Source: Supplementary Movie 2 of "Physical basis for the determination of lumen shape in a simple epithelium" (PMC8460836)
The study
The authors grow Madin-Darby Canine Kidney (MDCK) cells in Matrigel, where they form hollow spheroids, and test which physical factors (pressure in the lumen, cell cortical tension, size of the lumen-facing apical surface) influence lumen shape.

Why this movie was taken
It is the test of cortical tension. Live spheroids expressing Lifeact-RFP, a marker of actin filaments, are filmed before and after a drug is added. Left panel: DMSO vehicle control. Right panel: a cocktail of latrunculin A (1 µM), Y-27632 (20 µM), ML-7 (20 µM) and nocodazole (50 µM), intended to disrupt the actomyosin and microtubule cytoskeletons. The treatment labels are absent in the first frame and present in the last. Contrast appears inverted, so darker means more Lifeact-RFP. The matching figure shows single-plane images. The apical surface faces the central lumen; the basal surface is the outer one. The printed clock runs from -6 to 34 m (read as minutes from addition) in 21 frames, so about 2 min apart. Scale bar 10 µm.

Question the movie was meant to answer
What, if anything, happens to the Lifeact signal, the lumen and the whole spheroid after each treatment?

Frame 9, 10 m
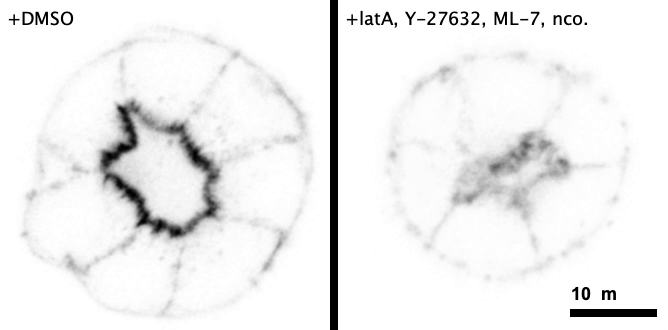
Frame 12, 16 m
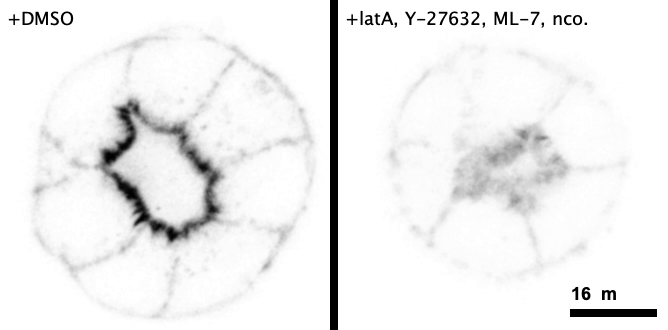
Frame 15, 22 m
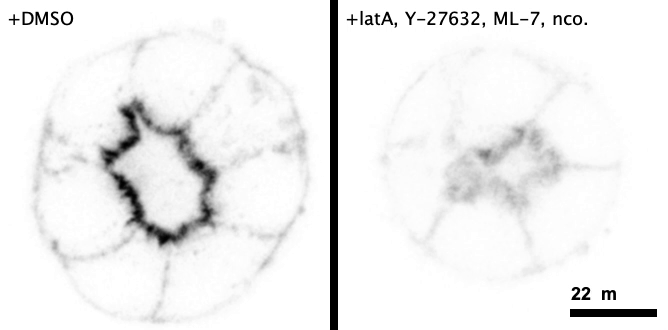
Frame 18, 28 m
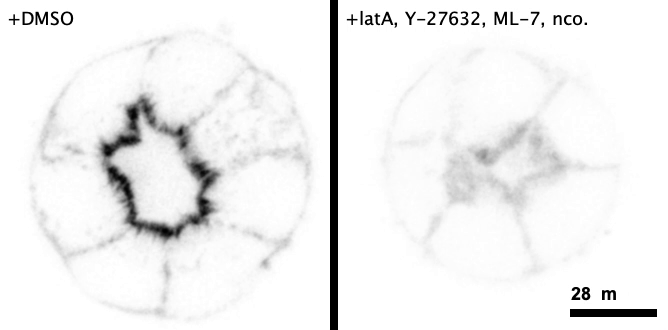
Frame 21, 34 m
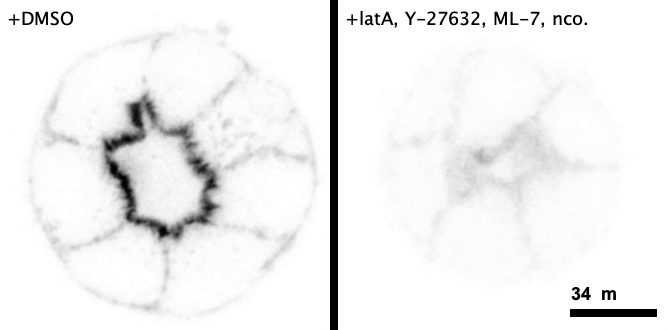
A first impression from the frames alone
The control lumen folds one recess into a narrow slit between two actin-rich apical surfaces. Seen: the notes call this a wedge that sharpens, but the recess beside it also changes. It is a broad corner early on. From about 16 min its walls approach, and by 30-34 min two dense, nearly parallel apical bands face each other across a thin gap, while the main lumen stays open. Known: hydrostatic pressure should be nearly equal throughout a connected lumen, so pressure alone does not favour closing one recess. Inference: local apical contraction, surplus apical membrane or a neighbour bulging inward could bring the surfaces together, an early step toward pinching off a side lumen. Tilt of the plane could exaggerate it.

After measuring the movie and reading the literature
Control lumen's upper corner becomes a narrow cleft
In one vehicle-only kidney-cell ball, one corner of the hollow centre went from a wide wedge to a narrow but open cleft while the ball slowly turned; most of the narrowing came before the time first reported, and a single image plane cannot show whether the shape or only the slice changed.

One recess, in one control spheroid, in one plane: that is all the evidence, and no test here can separate a change of lumen shape from a change of slice.

MDCK cells in Matrigel make small hollow balls whose lumen is often star-shaped, because apical faces bow inward and a cleft forms where two cells meet. The first reader saw one such cleft, in the vehicle control, fold into a slit from 16 min.

Measured against that, the timing fails. In frames 12-21 no anchor-free profile falls significantly (0 of 8), and the traced gap 3.2 µm along the wall has no trend and reopens in frame 17. Only the outermost traced gap keeps falling, 2.5 to 1.8 µm, p 0.06. Near-parallel walls are seen at 30-34 min, but also at 18-20 min.

Over the whole film the cleft does narrow. The traced gap falls from 3.0 to about 1.8 µm and is below its values in frames 1-4 in all 17 later frames. A width measure taken from the lumen outline agrees more modestly, 1.38 to 0.65 µm, while the left corner keeps its width, 2.41 to 2.22. So one of two well-tracked corners narrowed. It never closes: signal between the bands stays below both walls, and the recess stays joined to the lumen with a similar area at start and end.

Why is untested. The two traced apical lengths show no large trend, and the top cell's face bows inward early, which fits existing surfaces swinging rather than contracting or growing. Meanwhile cell borders turned about 17° clockwise, and the section changed: a bulge flattened, a forked border closed, and a grazing apical patch disappeared. The largest drop in image similarity, frames 4 to 5, coincides with a step in the gap. I put ordinary remodelling at 50% and mainly sectioning at 40%. Contraction, membrane addition and pinch-off have little support; elsewhere MDCK lumens are reported to merge with time.

The source paper partly shows this already. Fig. 3a displays this spheroid at -2 and +18 min with the recess narrower afterwards, not discussed, and Fig. 3g,h shows control lumens changing solidity in both directions. Its low-pressure, fixed-apical-area picture allows such clefts. What is left is the time course of one recess. Interest is low; the authors' z-stacks of eight control spheroids could settle it.

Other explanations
A. Mainly a section effect (tilt, z drift, 3D rotation), about 40%. FOR: grazing apical signal in frames 1-4 is gone by 5-7; image correlation is lowest (0.925) from frame 4 to 5, where the gap steps 2.71 to 2.24; cell outlines and vesicles change. AGAINST: change goes on after frame 5; the left corner does not narrow with it, though a tilt need not affect both corners alike.
B. Active local apical contraction, about 4%: no consistent shortening, no myosin marker.
C. Added surplus apical membrane, about 3%: no length growth seen.
D. Early pinch-off of a side lumen, about 3%: gap reopens and stays joined to the lumen; an MDCK study reports lumens going from several to one by fusion.
In-plane rotation alone cannot narrow a gap. The reader's argument from equal pressure does not single out a cause, because local cell shape can set the outline.

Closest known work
Nearest, opened: PMC8460836 (source). Same: this very spheroid before/after, cleft-like lumens, close non-adherent apical faces. Left as new: only the time course of one recess, including its partial reopening and the concurrent 17° turn.
PMC12238380 (opened by keyword): MDCK lumens imaged every 24 h, number rises then falls by fusion; it reports luminal pressure in MDCK cysts, in tension with the source's low-pressure view. No minute-scale recess narrowing in the passages read.
PMC8329733 (opened by keyword): hepatocyte apical bulkheads, plates from opposing cells sealed by tight junctions; no such bridge here.
PMC4686989 (abstract opening only, not opened): model of coherent rotation in confined sheets.

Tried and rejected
First wall tracing followed the wrong wall in frames 5-12; replaced. Outline threshold broke up. Lumen recess segmentation at thresholds 110 and 140 leaked in most or all frames; only 80 is cited. Anchor-free profiles on derotated frames have missing values and wrong-wall jumps, and are used only as a check. Corners other than the left and target were not reliably tracked. Hand-read end points remain a weakness of a check. Ten searches found no paper on this exact event; known cyst-rotation papers did not surface, so absence is weak evidence.

